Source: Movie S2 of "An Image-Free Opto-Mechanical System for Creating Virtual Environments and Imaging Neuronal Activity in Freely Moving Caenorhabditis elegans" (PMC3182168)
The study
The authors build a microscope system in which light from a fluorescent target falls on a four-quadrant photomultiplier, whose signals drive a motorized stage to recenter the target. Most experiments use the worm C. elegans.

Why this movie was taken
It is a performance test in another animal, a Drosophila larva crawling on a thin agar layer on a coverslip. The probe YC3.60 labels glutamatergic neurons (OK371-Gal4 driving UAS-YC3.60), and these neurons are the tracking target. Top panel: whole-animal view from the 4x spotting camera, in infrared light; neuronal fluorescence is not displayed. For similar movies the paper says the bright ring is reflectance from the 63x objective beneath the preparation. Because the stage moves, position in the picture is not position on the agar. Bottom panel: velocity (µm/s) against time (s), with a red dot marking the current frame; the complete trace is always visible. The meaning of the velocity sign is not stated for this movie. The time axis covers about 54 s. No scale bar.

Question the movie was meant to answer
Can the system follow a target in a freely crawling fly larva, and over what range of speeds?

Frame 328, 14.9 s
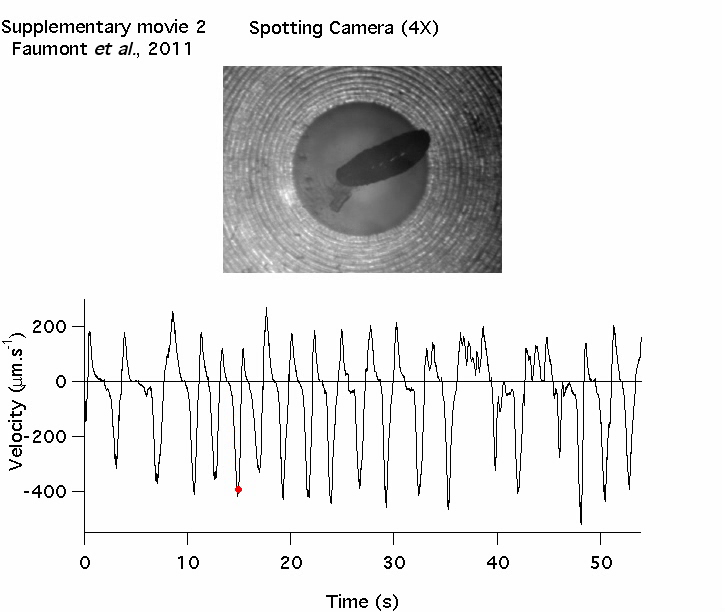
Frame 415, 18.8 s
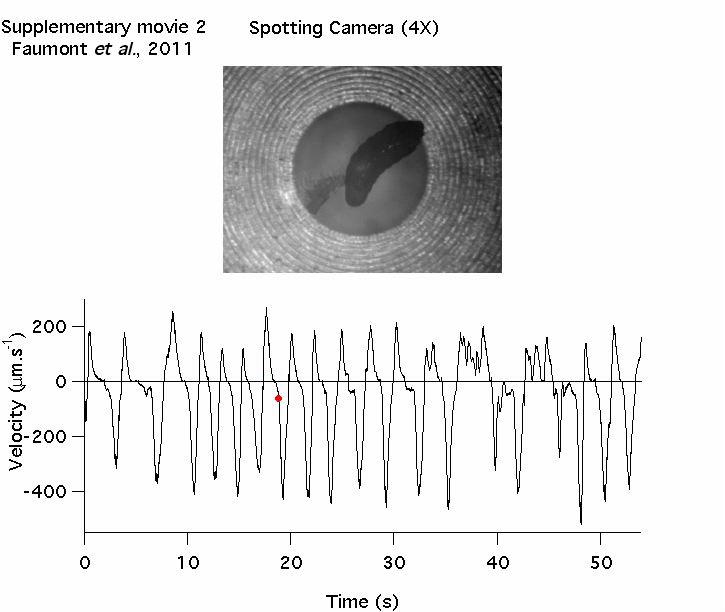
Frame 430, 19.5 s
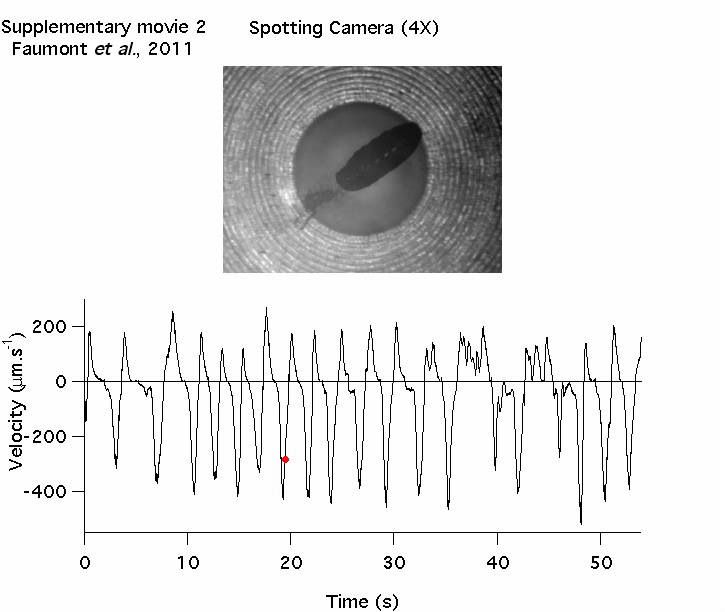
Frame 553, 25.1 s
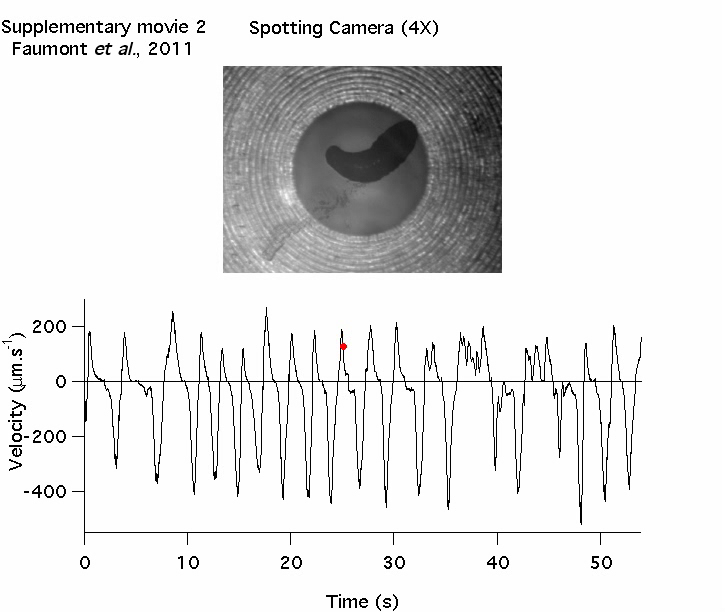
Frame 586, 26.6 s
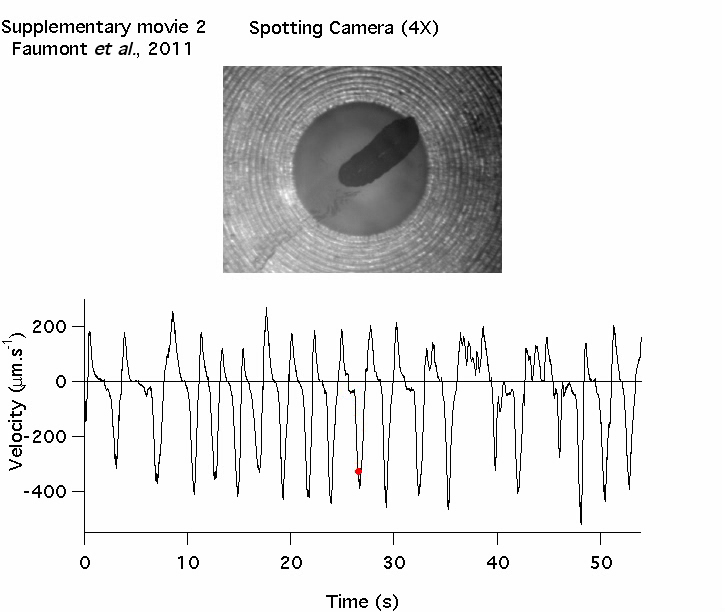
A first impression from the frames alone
Surge strength alternates strong-weak over about 16 consecutive strides and at first follows the side of the starting bend. Seen, by eye from the plotted trace: negative peaks run roughly -410, -360, -415, -330, -430, -420, -440, -390, -460, -410, -465, -320, -405, -280, -515, -435 µm/s, each one smaller or larger than both neighbours. The 19.3 and 21.7 s peaks differ by little more than reading error. Seen: up to 35.3 s the stronger surges mostly begin from an A-side curve (9.2, 13.9, 18.8, 23.1, 27.4-28.6, 33.9 s), and the weaker ones from a straight or B-side body (15.4, 20.0, 26.2, 30.8 s). After 36 s the side link fails although the zigzag continues. Inference: this could be a true period-two alternation of recruitment, as when one contraction leaves muscles or refilling incomplete for the next. It could equally be a left-right strength asymmetry or geometric: the nerve cord may travel farther when one kind of bend straightens, or signed velocity may depend on heading. A strict zigzag this long is unlikely by chance, but the pattern was found after the fact.

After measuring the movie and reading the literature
Backing-up maggot: uneven surges, equal step length
A fly larva that is crawling backward pulls its front end back alternately a little faster and a little slower for about eleven steps, but the steps do not alternate in length, and one animal cannot show why.

The tests that would settle the cause cannot be run here: side and stride parity coincide in 11 of 11 regular strides, there is one animal, and neither raw stage data nor cuticle landmarks are available. Two tests came out against the stronger reading. Step length does not alternate (P = 0.90), and the link to body side disappears when bends are simply split at zero (P = 0.23).

What is seen. The larva is backing up. The tracked target moves toward the non-swinging end in 12 of 12 measurable cycles, about 2 mm in 33 s, leaving debris behind at the swinging end. The companion worm movie labels negative velocity 'Reverse'. Each surge is therefore a retraction of the front end; that the swinging end is the head is inferred. The first reader missed this.

The reported peak heights are accurate, and 16 of them strictly zigzag, 14 of 14 turning points. That run is fragile: one link is two pixels, averaging over 0.45 s leaves 10 of 14, and the two weakest late surges are incomplete pulls of 134 and 92 µm. In the 11 regular strides from 10.7 to 35.3 s, weak surges lie below both neighbours in 5 of 5 cases in the trace and 4 of 5 in an independent speed from agar debris (period-two P = 0.002 and 0.019). They are slower and mostly broader, not shorter. The paper's heading projection does not produce this.

Side. The bend clearly reverses across 10 of 19 surges, stays in 5 and is unclear in 4; seven reversals run consecutively from 19.3 to 35.3 s. A-side surges are faster at cuts of 12 or 20 degrees (P = 0.03) but not at 0, 5 or 30, nor over all 19 surges. The strongest zigzag, 10.7-19.3 s, comes where bends barely alternate. Off-axis motion of the nerve cord may contribute.

The source uses the movie only as a speed test. Strong-weak alternation was already stated for forward-crawling larvae (PMC5117870), and bilateral asymmetry accompanies most backward waves (PMC4637366). What is left as new is a backward-crawling example with unequal speed and equal step length, and a run of side changes locked to strides. It is a weak lead from one larva. Many long backward bouts, scored from cuticle landmarks, would test it.

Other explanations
1. Chance plus choice of window and measure, with two incomplete late pulls extending the run. FOR: zigzag fades with smoothing, distance does not alternate, one link is 2 pixels, window post hoc. AGAINST: shuffle P 0.002-0.03; debris speed 4 of 5, P = 0.019 (the debris and trace record the same strides, so this checks reading, not chance). Probability 0.45.
2. Intrinsic strong-weak wave rhythm. FOR: 10.7-19.3 s alternates strongly (411, 356, 418, 331, 429) although three of five onset bends are small or unchanged in sign (-1, +16, +7); such forward waves are on record. AGAINST: no alternation of step length. Probability 0.3.
3. Left-right difference with the head switching side each stride. FOR: 19.3-35.3 s, detrended A-side surges exceed B-side by 41 µm/s (trace) and 23 (debris), n = 7. AGAINST: threshold-dependent (P 0.03 to 0.23), no significant correlation with signed bend in 11 strides (rho 0.46, P = 0.15), absent over 19 surges, fails at 10.7-19.3 s. Probability 0.2.
4. Off-axis movement of the tracked nerve cord as the body straightens. FOR: along-axis difference 354 vs 326 (P = 0.18) is weaker than unsigned 366 vs 331 (P = 0.03). Not excluded; probability 0.3 as a contributor to 3.
5. Projection on running heading (Methods; stated for worms). AGAINST: applying it to debris flow changes peaks by 5 µm/s or less. Probability 0.03.
6. Digitising error: noise 3-4 µm/s; affects only the 21.8 s link.
1-3 are not fully exclusive.

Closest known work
NEAREST: PMC5117870 (opened by passages), Wystrach et al. 2016. SAME: some larvae 'alternate continuously between a weaker and stronger peristalsis wave'; continuous left-right oscillation of the anterior body. DIFFERS: forward crawling, tail speed, lateral and peristaltic rhythms reported as decoupled. LEFT AS NEW: the same kind of alternation in backward crawling, in peak speed and not in step length, and seven consecutive strides with a change of head side.
PMC4637366 (opened by passages), Pulver et al. 2015: bilateral asymmetry in 63 ± 21% of backward waves vs 11 ± 7% of forward; backward interval 1.79 ± 0.56 s; more than one or two backward waves at a time rare without a ligature. No passage found reports side or strength alternation.
PMC7605633 (opened by passages): blue light evokes backward crawling, also 'bending with backward locomotion'; a likely trigger here (436 nm excitation) but inferred.
PMC13480992, PMC6636753, PMC9018013, opened by passages: forward crawl-bend coupling, a mechanical model for both directions, fictive headsweeps.

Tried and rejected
First segmentation merged body and objective rim; its bend and length values were discarded and redone. Debris flow after 36 s unusable. Body-width kymograph looked head-to-tail, but the event-triggered average gave no clean lag. Preceding interval, starting length, shortening and absolute bend did not predict peak. Side contrast at six bend cuts: significant only at 12 and 20 deg. Positive dot peaks clipped by my crop, not used.

